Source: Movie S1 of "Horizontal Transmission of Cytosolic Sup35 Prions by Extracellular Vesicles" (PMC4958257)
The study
The authors work with mouse N2a neuroblastoma cells that make NM, the prion domain region of the yeast protein Sup35. Donor cells carry NM with an HA tag in aggregated form; recipient cells make NM fused to GFP in soluble form. They ask whether material released by donors into the culture medium affects NM in recipients.

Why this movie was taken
It is the live-cell part of the recipient-cell assay. Recipient N2a cells expressing soluble, cytosolic NM-GFP (green) were exposed to the exosome-enriched pellet (P4, 100,000 x g) from medium of donor clone s2E. Only NM-GFP is seen; the donor NM-HA carries no fluorescent tag. Single panel, no untreated control in the file. Imaging ran from 0 to 16 h after exposure, one frame every 6 min (160 frames). No clock or scale bar is visible in the frames supplied, and the scale is not stated.

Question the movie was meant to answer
Does the distribution of NM-GFP in recipient cells change after exposure, and if so when, where, and how does it behave when cells divide?

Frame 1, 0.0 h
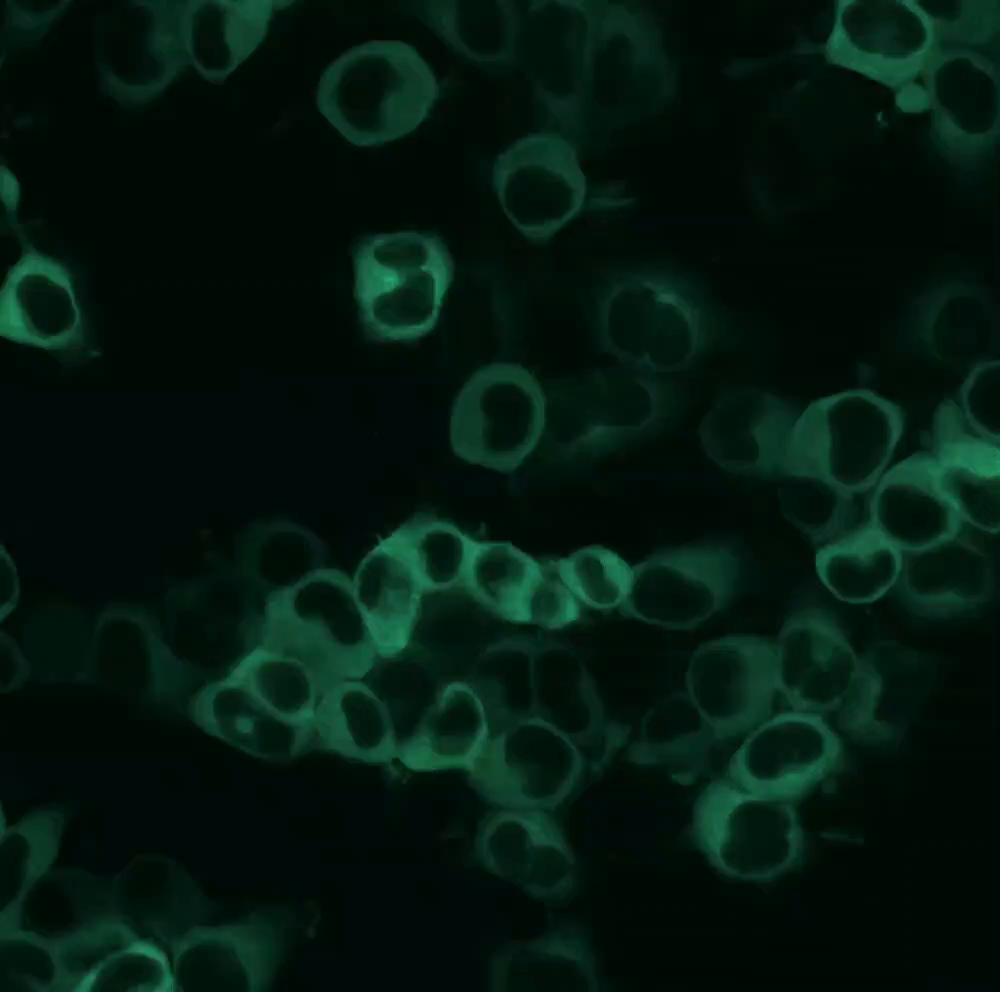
These N2a recipient cells start with NM-GFP in its soluble state: the protein spreads smoothly through the cytosol and is largely kept out of the nuclei, which stand out as dark ovals or lobed shapes. NM is the prion domain region of yeast Sup35. Its N domain is rich in glutamine and asparagine and can fold into amyloid, while the charged M region helps keep it soluble. NM shares no sequence homology with mammalian proteins, and full-length NM made in N2a cells aggregates by itself in fewer than 0.3% of them (PMC6048315). It therefore usually stays dispersed until an aggregated seed reaches the cytosol and recruits it.

The experiment probes whether vesicles in the donor pellet can deliver that seed. Donor NM-HA is invisible here, so uptake cannot be seen; only a response of the cell's own NM-GFP, condensing from haze into foci, would report it.

No cell yet shows clear cytosolic puncta. Brightness differs widely between neighbours, probably reflecting expression level and cell thickness or focus. The brighter patch between the nuclear lobes of one isolated cell, and a small spot within a nuclear outline in the lower cluster, are probably cytosol filling nuclear folds, though a pre-existing focus cannot be excluded. Most cells appear to be in interphase, with intact nuclear boundaries.

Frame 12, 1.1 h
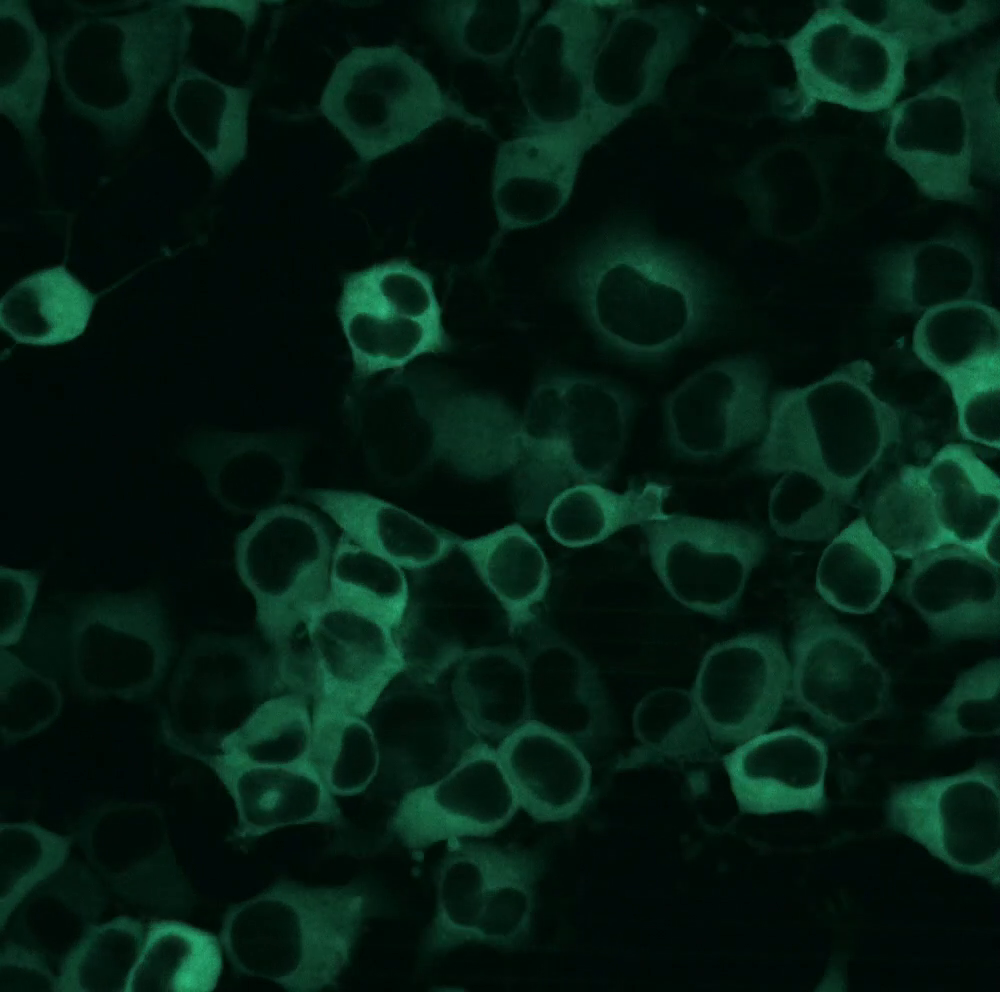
The recipient cells still hold NM-GFP in its soluble form an hour into exposure, while their shapes change and two of them appear to enter mitosis. A cell in the right-hand cluster loses nuclear exclusion between 0.7 and 0.8 h, and a round mid-field cell does so between 0.9 and 1.0 h; NM-GFP fills each former nuclear space within one frame, probably through nuclear envelope breakdown. Elsewhere nuclei stay dark, the cytosol stays smooth, and no new focus appears and persists. This fits a lag: a seed would have to be taken up, reach the cytosol and recruit enough NM-GFP to be seen. None of those steps is visible, so the lack of foci cannot separate slow delivery from no delivery.

Meanwhile the compact row at the top of the central cluster loosens early, then its cells become angular and tapered. The isolated cell at the left edge of the field extends long, thin processes. N2a cells are probably re-adhering and spreading after handling; nothing ties this to the pellet.

The spot inside one lower-cluster nucleus persists without clear growth, at roughly cytosolic brightness, favouring a cytoplasm-filled nuclear invagination over a growing aggregate.

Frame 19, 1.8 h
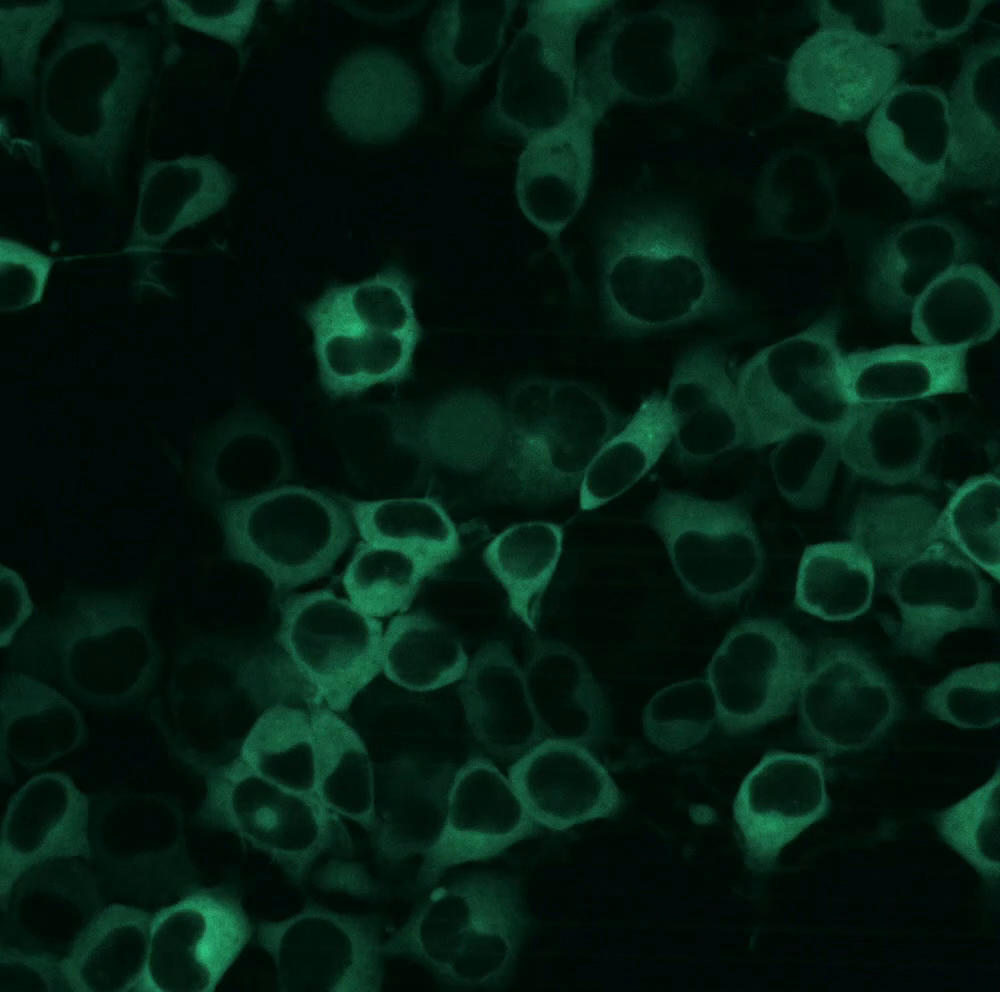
Two more recipient cells appear to enter mitosis, and NM-GFP responds as a soluble protein would. The large cell near the top edge keeps a dark nucleus through 1.5 h, then by 1.6 h is a smooth, rounded, evenly filled disk. A bright cell at the upper right makes the same switch between 1.7 and 1.8 h. Nuclear envelope breakdown probably lets NM-GFP flood the former nuclear space; rounding can also lift a cell relative to the focal plane, and no chromosome plate or cleavage is visible yet. The mid-field cell that lost nuclear exclusion at 1.0 h stays a dim round disk, and the right-hand one also remains nucleus-free.

NM-GFP looks slightly grainy beside the nucleus in a few interphase cells, but these specks are faint and seen only late, so they are not yet convincing aggregates. The intranuclear spot persists without clear growth. Meanwhile a small central cell elongates toward its neighbours, showing continued motility.

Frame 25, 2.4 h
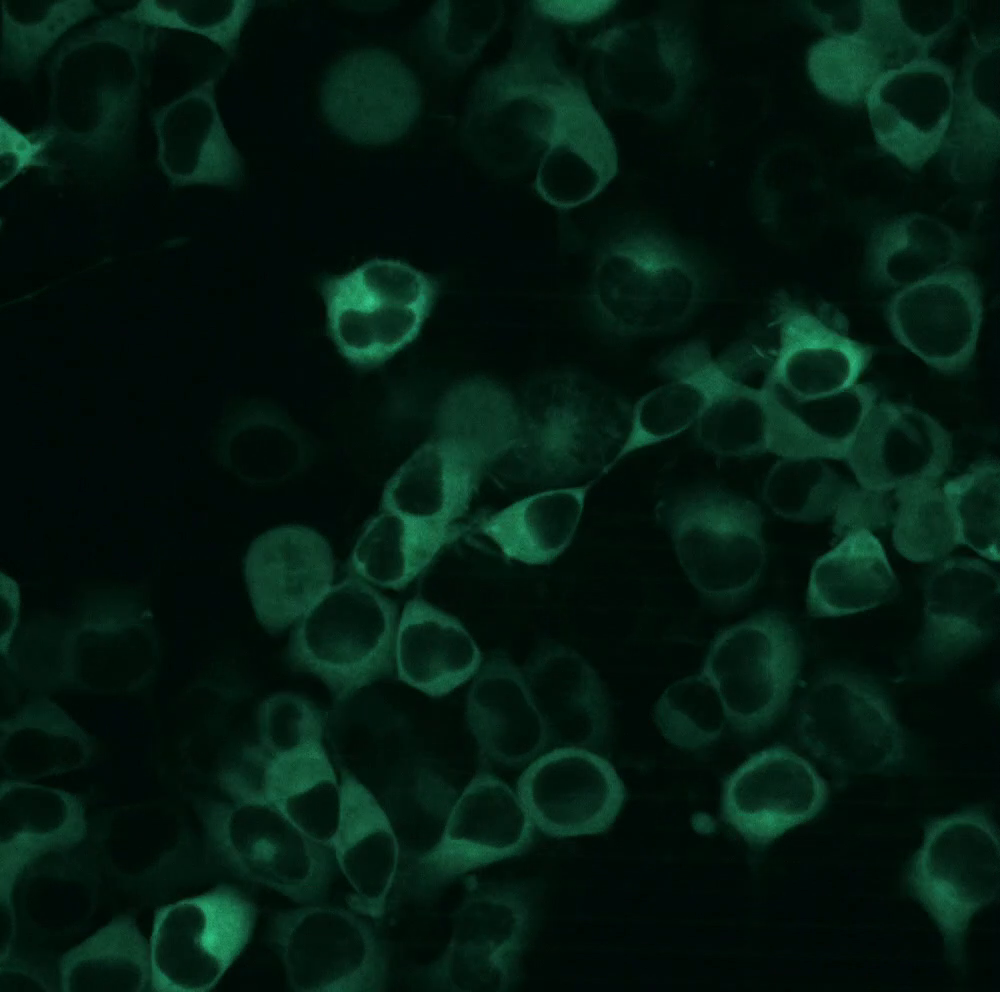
A recipient cell now completes division while its NM-GFP stays soluble. On the right, the dim cell that lost nuclear exclusion at about 0.8 h is single at 2.2 h and two adjoining round cells at 2.3 h, about 1.5 h after entering mitosis; neither carries a visible focus.

Another cell, at the left end of the central cluster, appears to enter mitosis, and its NM-GFP again behaves as a freely mobile protein. Its nucleus is dark and sharply bounded through 2.1 h, yet by 2.2 h NM-GFP fills that space and the cell then rounds. That is probably nuclear envelope breakdown, completed within about one 6-min frame. Faint darker patches remaining in the middle may be condensed chromosomes excluding the protein. The mid-field disk has stayed round since 1.0 h, so it may be in slow mitosis or simply a rounded cell.

Faint specks appear by 2.3-2.4 h beside the nucleus of a bright cell in the right-hand cluster, but they are barely above the haze, so aggregation remains unproven. The intranuclear spot persists without clear growth. Near the cluster, a tapered cell withdraws its trailing tail and extends short protrusions toward its neighbours, showing active cytoskeletal remodelling.

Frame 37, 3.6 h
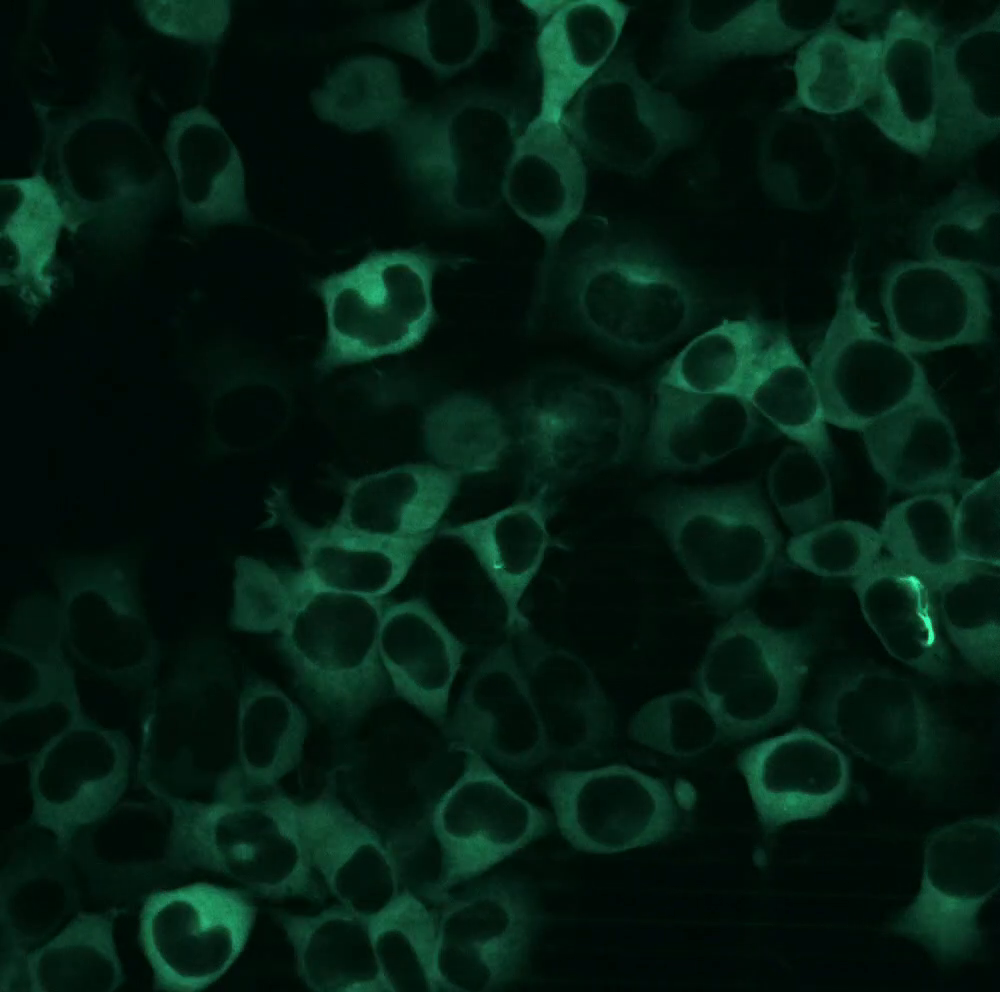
NM-GFP now condenses in one recipient cell, the first convincing aggregation. In this cell of the right-hand cluster, the faint juxtanuclear specks sharpen into tiny foci by 2.6 h, brighten on one side by 3.0 h, and by 3.6 h form an intense curved strand along the nuclear edge. Meanwhile the surrounding cytosol dims markedly, suggesting that the strand grows by drawing in existing soluble NM-GFP, as templated polymerisation would; a focus shift could add to the dimming. A second cell, the small tapered one in mid-field, shows a juxtanuclear focus from about 2.8 h that persists and becomes a short streak by 3.2-3.6 h. Most neighbours remain diffuse, so onset is cell by cell. Donor seeds could explain this, but without a control spontaneous nucleation remains possible.

Soluble NM-GFP also reports cells leaving mitosis. The two daughters on the right exclude it from re-formed nuclei by about 3.1-3.3 h. The upper-right rounded cell again excludes it from a nucleus-like region, though no cleavage was seen there, and the large disk near the top edge stays round until 3.4 h, then also begins to exclude it.

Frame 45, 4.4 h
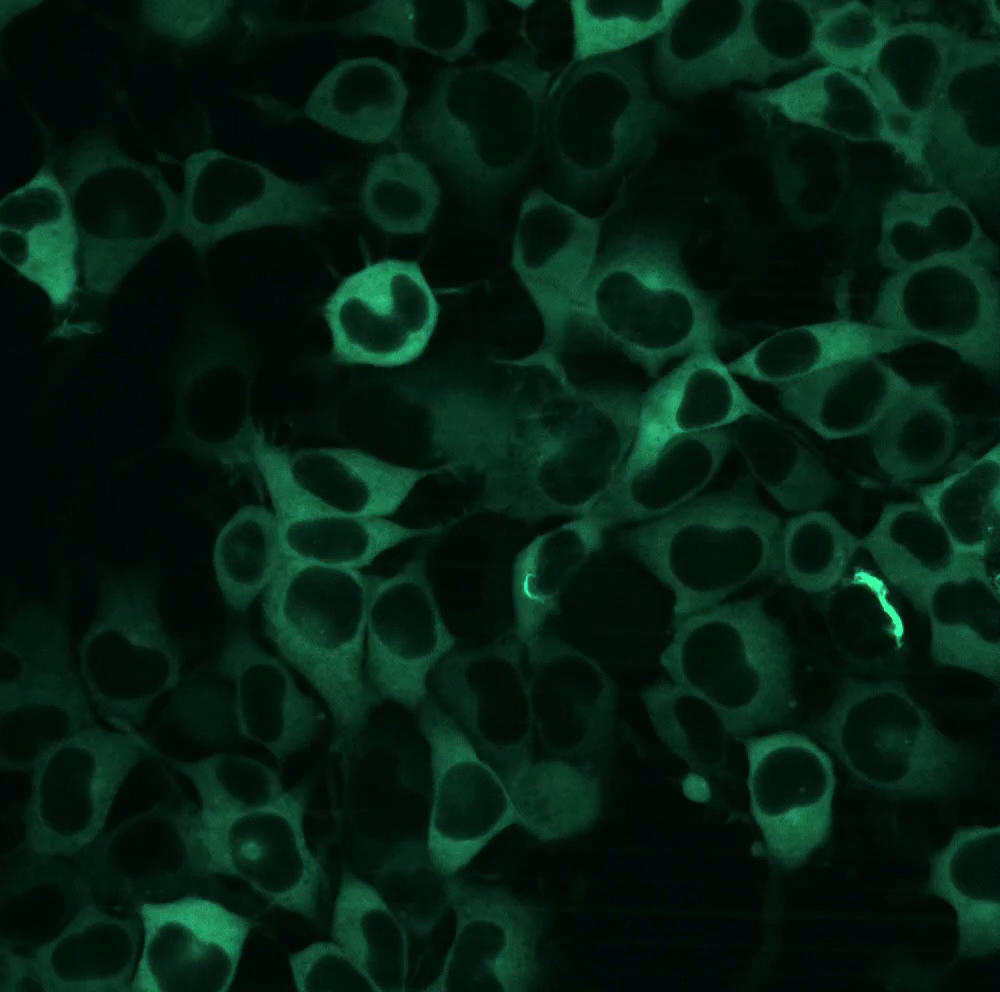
NM-GFP aggregation now clearly advances in two recipient cells. In the small tapered mid-field cell, the juxtanuclear focus lengthens along the nuclear edge into a thin arc by 4.1 h and a bright hook by 4.4 h, a gradual extension that fits fibrils growing by adding soluble NM-GFP. In the right-hand cell the strand becomes thicker and the remaining cytosol is almost dark, while neighbours in the same plane stay bright. That favours depletion of the soluble pool over the focus shift I raised earlier. No other cell shows a convincing strand, so conversion remains rare.

Cells that keep soluble NM-GFP pass through mitosis without forming foci. The former disk near the top edge is replaced by two neighbouring cells with dark nuclei, probably daughters. The third mitotic cell, at the left end of the central cluster, regains a nucleus by 3.9 h. A lower-centre cell loses its nuclear exclusion between 4.0 and 4.1 h and rounds up, probably entering mitosis. Neither aggregate-bearing cell has divided yet.

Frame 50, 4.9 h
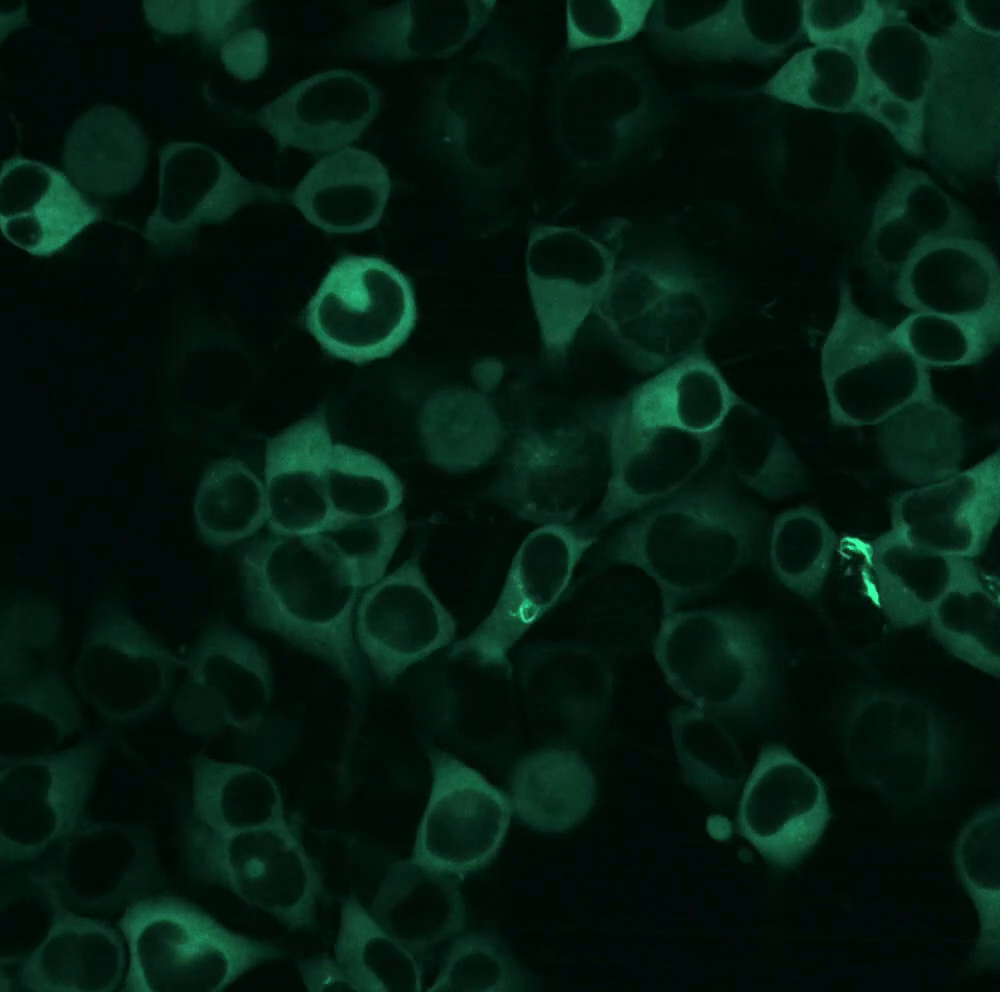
The two converted cells keep remodelling their NM-GFP aggregates, but at different stages. In the small mid-field cell, the hook lengthens, sprouts a side strand by about 4.7 h and curls into a loop beside the nucleus by 4.9 h. Fibrils that elongate and bundle in a narrow cytoplasm would probably bend this way, though cell elongation or cytoskeletal forces could also coil them. Its cytosol still holds visible soluble NM-GFP, so growth need not be limited by supply yet. In the right-hand cell the cytosol stays almost dark, and the single thick strand frays into several bundles; fragmentation or rearrangement could explain that. Thread-like signal in a cell at the right edge may mark a third conversion, but it is cut off by the field.

Foci-free cells keep entering mitosis: one at the upper left loses nuclear exclusion between 4.6 and 4.7 h and is round by 4.9 h, and one on the right does likewise. The lower-centre cell remains round, with no cleavage visible. Neither cell with a clear aggregate has divided.

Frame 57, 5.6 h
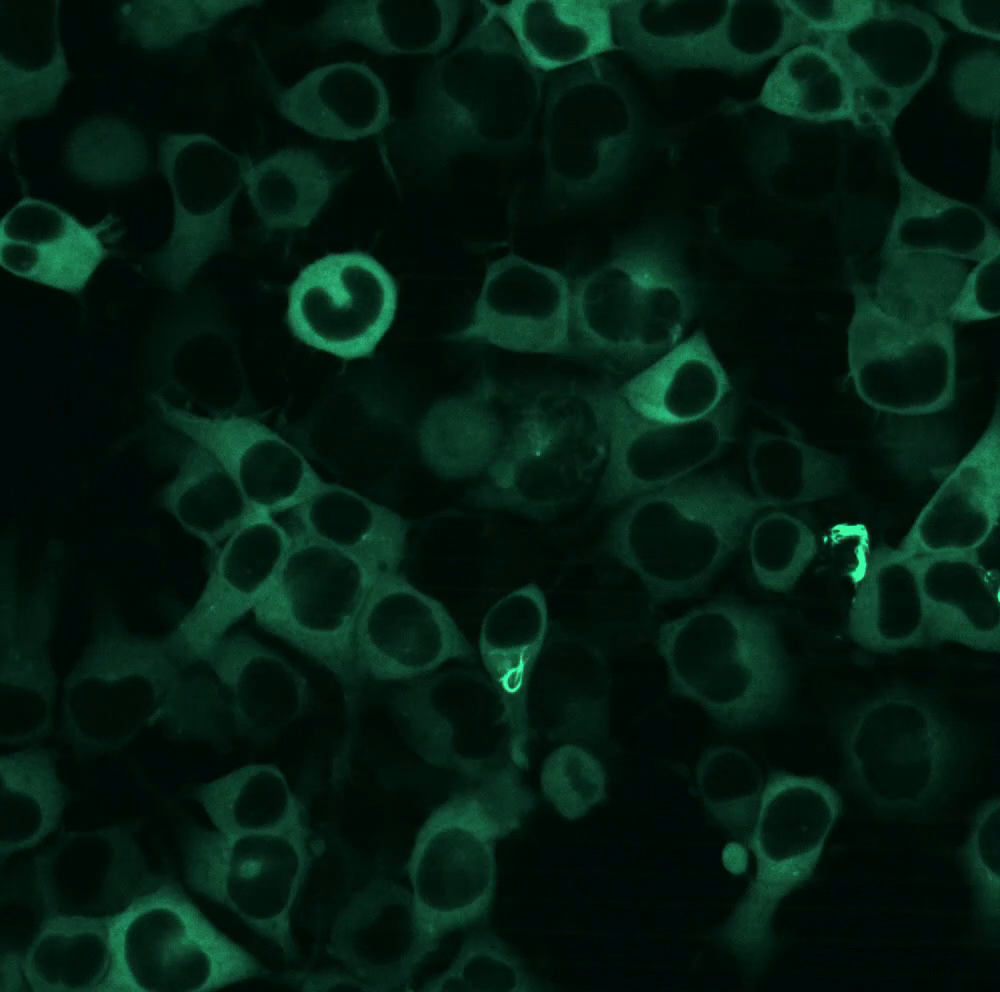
NM-GFP keeps accumulating in the aggregate of the small mid-field cell. Its single loop gains side strands by 5.0-5.2 h and becomes a thicker, brighter, branched bundle by 5.6 h, as expected if fibrils lengthen and gather laterally. The remaining cytosol now looks somewhat dimmer, so this cell may be starting to deplete its soluble pool. The bundle stays beside the nucleus while the cell migrates, so it travels as cytoplasmic cargo.

In the right-hand cell, the frayed bundles draw together into a bracket shape without obvious further growth. With its cytosol still dark, rearrangement rather than new recruitment probably dominates. Puncta persist and brighten in a dim cell cut off by the right edge, strengthening the case for a third conversion; the intense signal beside it is smooth soluble NM-GFP in a strongly expressing neighbour. Faint specks in the central cluster and the large mid-field cell remain tentative.

Foci-free cells continue cycling. One on the right loses nuclear exclusion between 5.2 and 5.4 h. The rounded lower-centre cell probably divides between 5.4 and 5.5 h: it abruptly shrinks, an NM-GFP-poor area, probably chromatin or a re-forming nucleus, appears in it, and a blurred second lobe lies beside it. Neither clear converter divides.

